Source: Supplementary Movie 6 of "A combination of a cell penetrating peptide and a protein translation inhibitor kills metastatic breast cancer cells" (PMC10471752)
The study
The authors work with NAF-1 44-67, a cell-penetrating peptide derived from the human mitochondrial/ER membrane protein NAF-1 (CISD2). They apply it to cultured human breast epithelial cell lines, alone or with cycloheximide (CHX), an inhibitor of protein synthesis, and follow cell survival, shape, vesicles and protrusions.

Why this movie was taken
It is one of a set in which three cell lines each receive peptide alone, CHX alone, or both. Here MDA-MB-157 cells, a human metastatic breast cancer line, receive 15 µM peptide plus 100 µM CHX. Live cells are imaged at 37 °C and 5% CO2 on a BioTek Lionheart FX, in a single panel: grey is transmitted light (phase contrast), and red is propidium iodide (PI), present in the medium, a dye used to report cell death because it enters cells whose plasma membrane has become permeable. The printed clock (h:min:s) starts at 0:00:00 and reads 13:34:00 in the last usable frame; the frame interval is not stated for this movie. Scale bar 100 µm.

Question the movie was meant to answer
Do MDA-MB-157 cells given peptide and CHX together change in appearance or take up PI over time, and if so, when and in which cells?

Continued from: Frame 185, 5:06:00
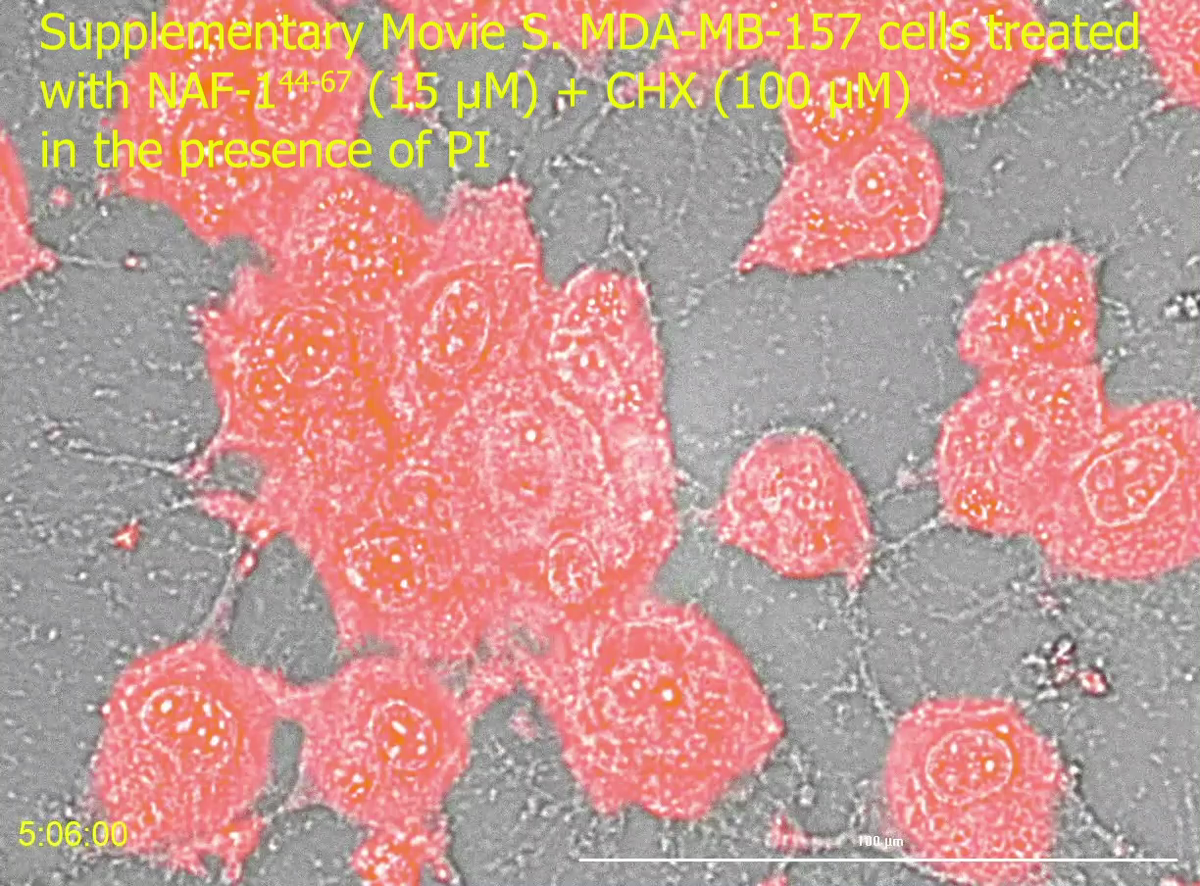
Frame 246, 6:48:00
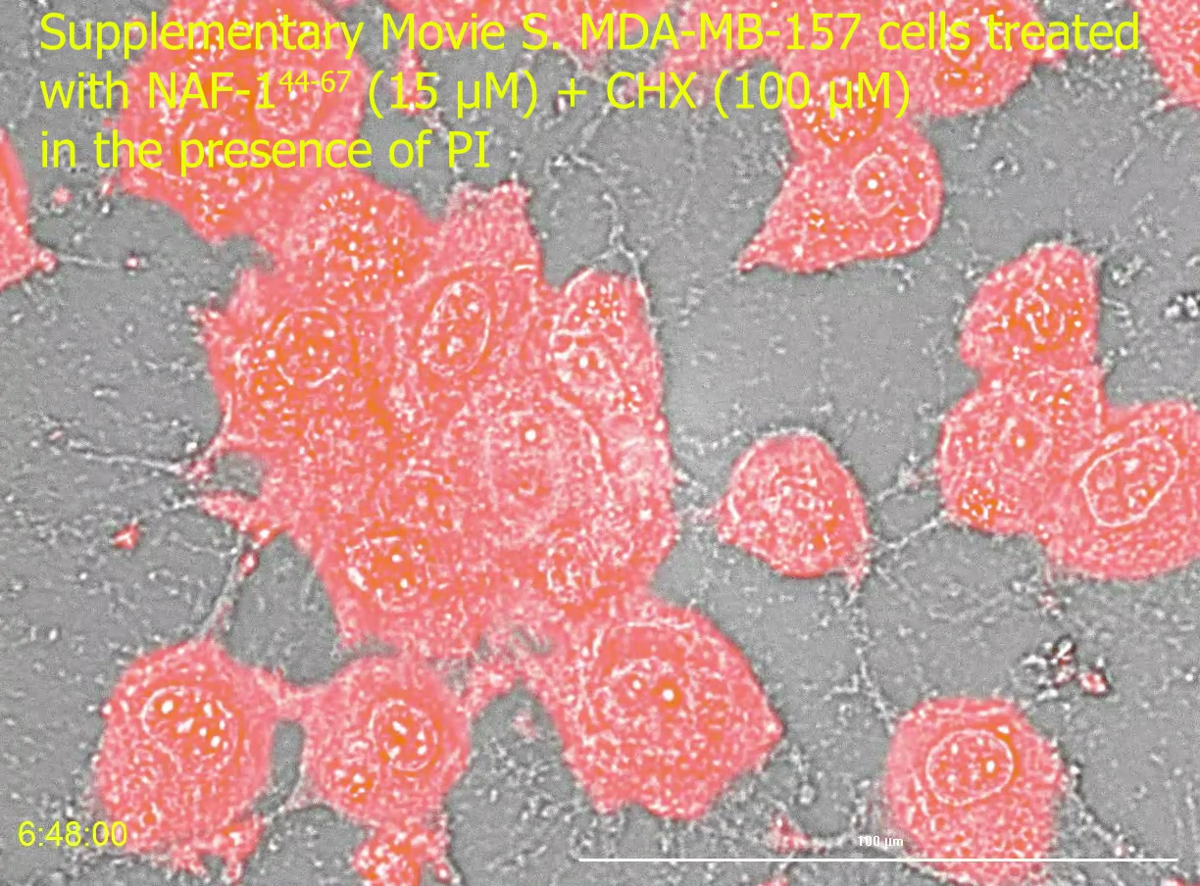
The permeabilized cells remain structurally arrested for another 102 minutes. Every clearly visible cell keeps its outline and neighbours, and the thin fibres linking the central cell to the right-hand group stay in place, so no digestion of adhesions or cell remnants is strong enough to release them. PI still fills the cell bodies, but its saturated display could conceal gradual loss of RNA or DNA.

The right-edge and lower-right nuclei retain continuous rims around their nucleolus-like bodies, again without visible fragmentation. The oval nucleus at the lower edge of the crowded group is less distinct than at 5:06, while the central cell's granules are crisper; these opposite shifts support focus as the cause of the differences I noted then. A pale, rounded patch at the group's right margin looks smoother, possibly a swollen vesicle or old bleb, but a patch was already there and the change is too slight to call new blebbing.

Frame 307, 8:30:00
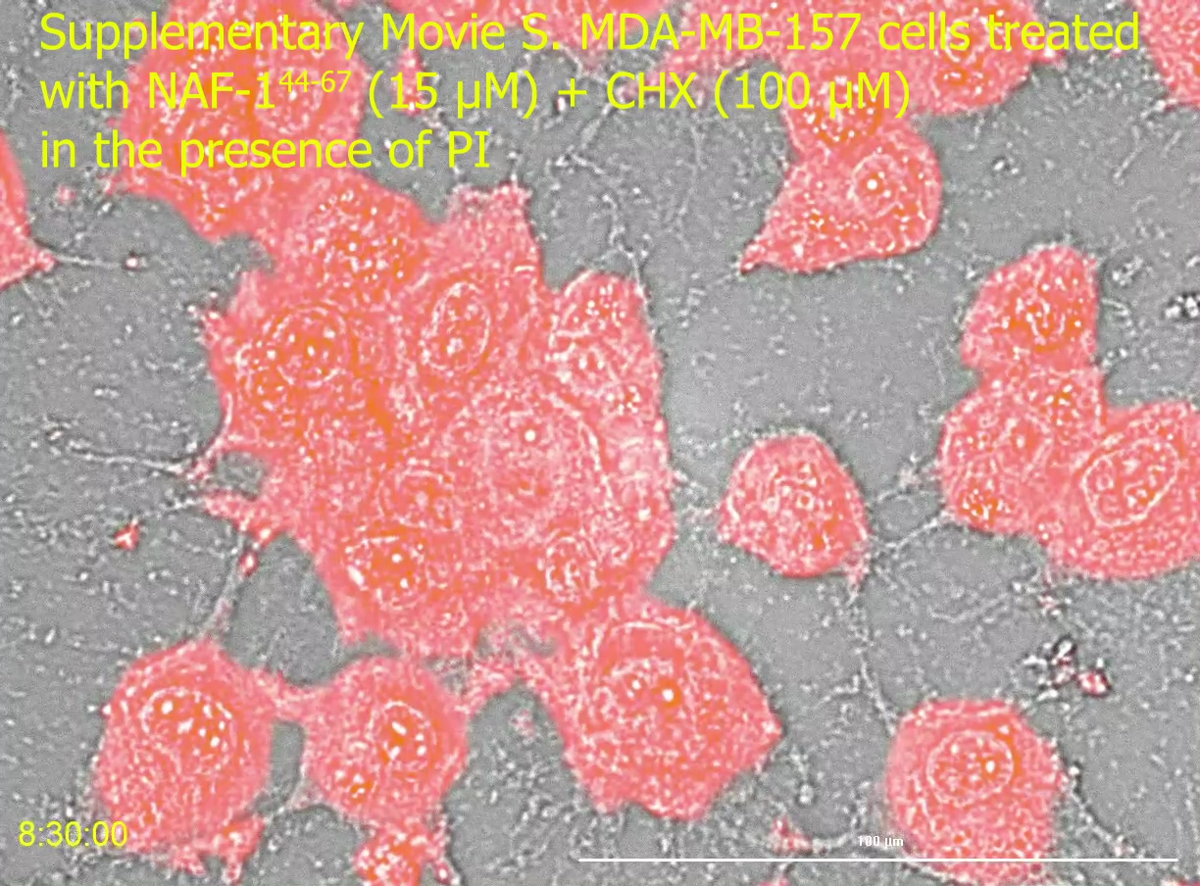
The permeabilized cells stay structurally arrested for another 102 minutes, now more than seven hours after the last clear holdout opened. Every clearly visible cell keeps its outline and neighbours, and the central cell is still tethered by the same thin fibres. Any enzymes still active in these remnants have therefore not visibly cut adhesions or dismantled cell bodies. PI remains throughout the cells, so substantial nucleic acid, probably including ribosomal RNA, is still held in place, although saturation would hide partial loss.

The right-edge and lower-right nuclei keep continuous outlines around their nucleolus-like bodies. Their rims are softer now, but rim contrast varies in both directions over the interval, so this is not envelope breakdown. The pale patch at the crowded group's right margin keeps its place, outline and texture, so it neither swells nor collapses. It may be a static remnant such as an old bleb, but its stability means it reports no activity at the cell edge.

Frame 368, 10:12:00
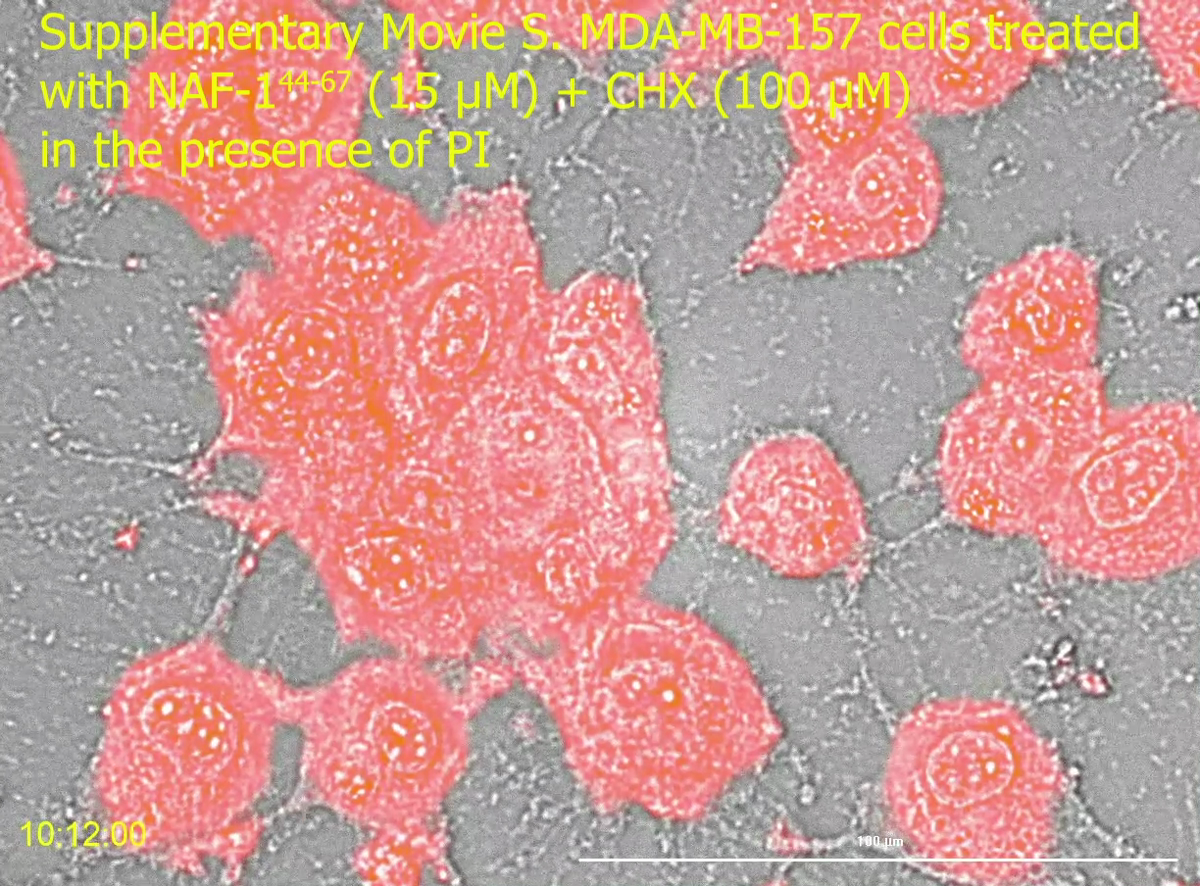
The permeabilized cells did not visibly change over another 102 minutes, about nine hours after the last clear holdout opened. Each keeps its outline, neighbours and PI signal, and the central cell's thin tethers remain in place. The right-edge and lower-right nuclei have crisp, continuous rims again, which supports my reading that the softer rims at 8:30 came from focus and not envelope breakdown. The bright nucleolus-like bodies also stay in place, so nuclear contents are probably still held in a cross-linked or coagulated matrix.

No PI-negative cell enters the open substrate to spread there or engulf the remains, so the view gives no sign of survivors recolonizing it. This persistence fits irreversible loss of function and, without nuclear fragmentation, still favours necrosis-like death; it cannot identify the pathway or separate the effects of peptide and CHX.

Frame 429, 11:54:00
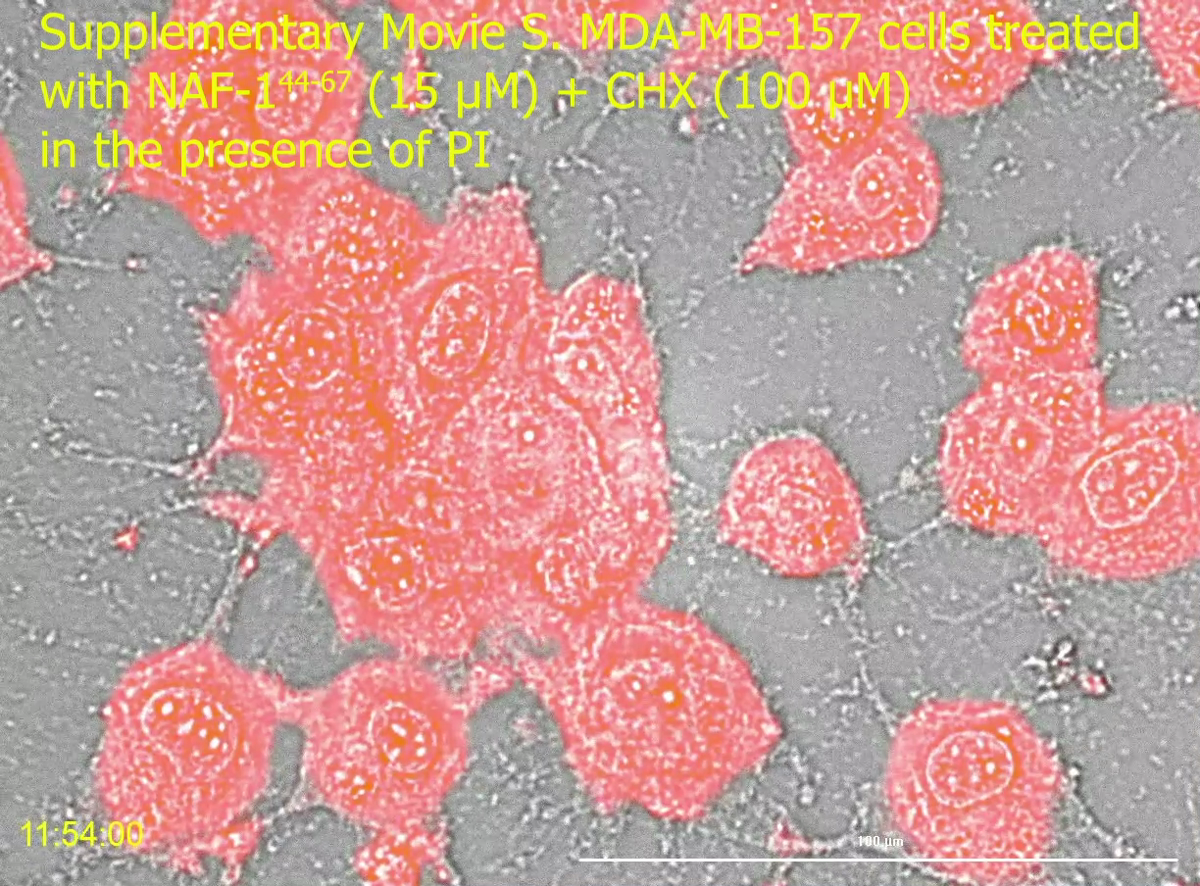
The permeabilized cells stay structurally arrested for another 102 minutes, nearly eleven hours after the last clear holdout opened. Each keeps its outline, neighbours and PI signal, and the fibres between the lower-left cell and the crowded group remain uncut, as do the central cell's tethers. Several nuclear rims sharpen together around 10:28 and then soften again. Separate dead cells would hardly change and revert in step, so this is focus, and the envelopes still look continuous around their nucleolus-like bodies.

The only real movement is outside the cells. A small, faintly PI-tinged particle wanders irregularly beside the crowded group's upper edge from about 11:02, moving a few micrometres between successive views, and from about 11:36 drifts off toward the upper-right casualty, where it lies at 11:54. Its continuous, irregular path marks it as loose debris in the medium. No visible cell has lost a matching piece, so its origin remains unknown.

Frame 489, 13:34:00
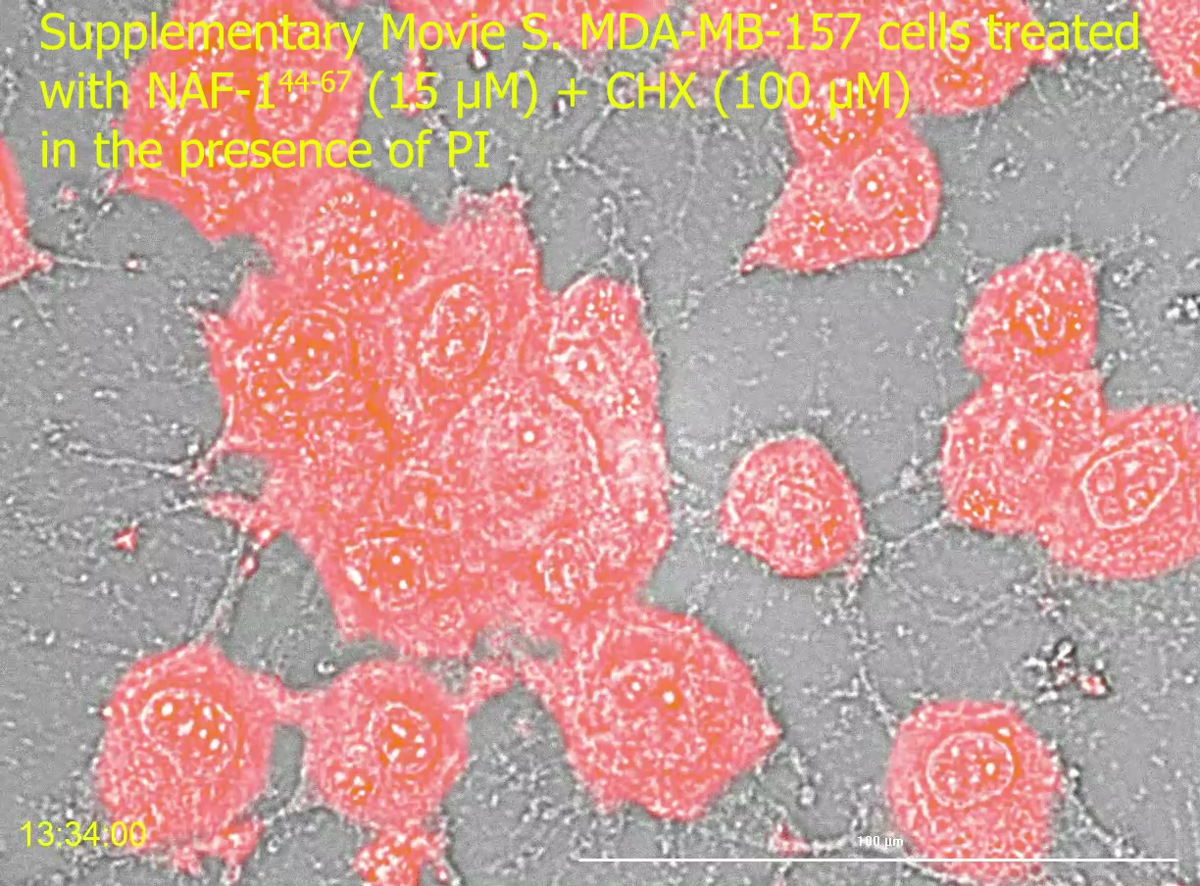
The permeabilized cells end the movie structurally arrested, about twelve and a half hours after the last clear holdout opened. Each keeps its outline, neighbours and PI signal, and the central cell's tethers are unbroken. Nuclear rims remain continuous around nucleolus-like bodies, so the passive scaffold of remnants has outlasted the hour of membrane failure many times over.

Outside the cells, the same wandering particle, roughly 2 µm wide, crosses the gap between the upper-right casualty and the crowded group, returns to the group's upper edge around 13:00 and is lost there by 13:16. Its irregular displacements of about 15 µm per quarter hour are compatible with Brownian motion or weak convection. A second speck moves about in the enclosed gap between the crowded group and the lower-left cells from about 12:36. No cell changes as they pass.

All clearly visible cells became permeable within about an hour, at staggered times, and none recovered visibly. Persistent, unfragmented nuclei favour necrosis-like death. In the companion movies of this cell line, neither peptide alone nor CHX alone produces such a wave, so the two together are probably responsible, although each movie is a single field.

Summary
MDA-MB-157 cells stay alive behind a plasma membrane that excludes PI and under a cortex whose tension they actively maintain. Under peptide plus CHX, both controls failed cell by cell. At 0:00 all visible cells were spread and PI-negative. PI filled the first nucleus by 0:02, part of the crowded group by 0:04 and most of it by 0:08, and further cells to 0:24. The remaining PI-excluding cells meanwhile withdrew their margins and became compact, leaving fibres on the substrate. Their membranes then failed too, one at 0:38, most between 0:46 and 0:56, and the central cell last, at 1:04. Each full opening was usually complete within minutes, though the lower-centre cell admitted traces of PI from about 0:36 before flooding at 0:54. From 1:04 to 13:34 the permeable cells kept their outlines, tethers and unfragmented nuclei, with no visible recovery. This favours necrosis-like death, probably through membrane damage with loss of ATP and ion gradients, although neither was measured and the pathway is untested.

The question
The movie answers this clearly for the cells in view. They changed shape and took up PI, and every clearly visible cell was PI-positive by 1:04. The 0:00 frame shows none stained; 0:26 shows most stained, with several contracted cells still excluding PI; 0:58 leaves only the central cell; 5:06 and 13:34 show all stained and structurally unchanged. Cells partly hidden by the title are less certain. Companion movies suggest that the combination matters. In this line, peptide alone leaves most cells PI-negative over about 19.6 hours, and CHX alone shows a few PI-positive nuclei, most from its first frame, with no wave. MDA-MB-231 cells given both leak progressively over hours, whereas most MCF-10A cells given both still exclude PI after almost 19 hours, in line with reports that this peptide permeates malignant but not normal cells [PMC9604715]. Each movie is one small field, the delay between treatment and clock zero is unknown, and PI cannot identify the death pathway.

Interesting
Late-failing cells contracted while excluding PI, and several, including the upper-right and central cells, broadened as they opened (0:58 against 5:06 for the central cell). Actomyosin tension may rise under sublethal damage, then vanish with ATP or yield to water entry. I am confident of the contraction, less so of its cause. Calcium and ATP reporters, with blebbistatin, would test it.

In the lower-centre cell, marginal PI appeared about half an hour before flooding, and faint PI over its nucleolus-like bodies about 16 minutes before. That suggests a slow leak held in check, perhaps by repair, before a larger breach; the marginal PI of this and other holdouts (0:26, 0:58) could instead be nucleic acids stuck to the surface. Nuclease treatment, a second impermeant dye and annexin A2 or ESCRT-III repair markers would separate these.

Dead cells kept nuclei, granules and tethers for about twelve and a half hours, as if fixed. Cross-linked or peptide-coagulated contents might explain this. The persistence is clear, the mechanism a guess. Labelled peptide, protein-extraction assays and comparison with detergent-killed cells would test it.

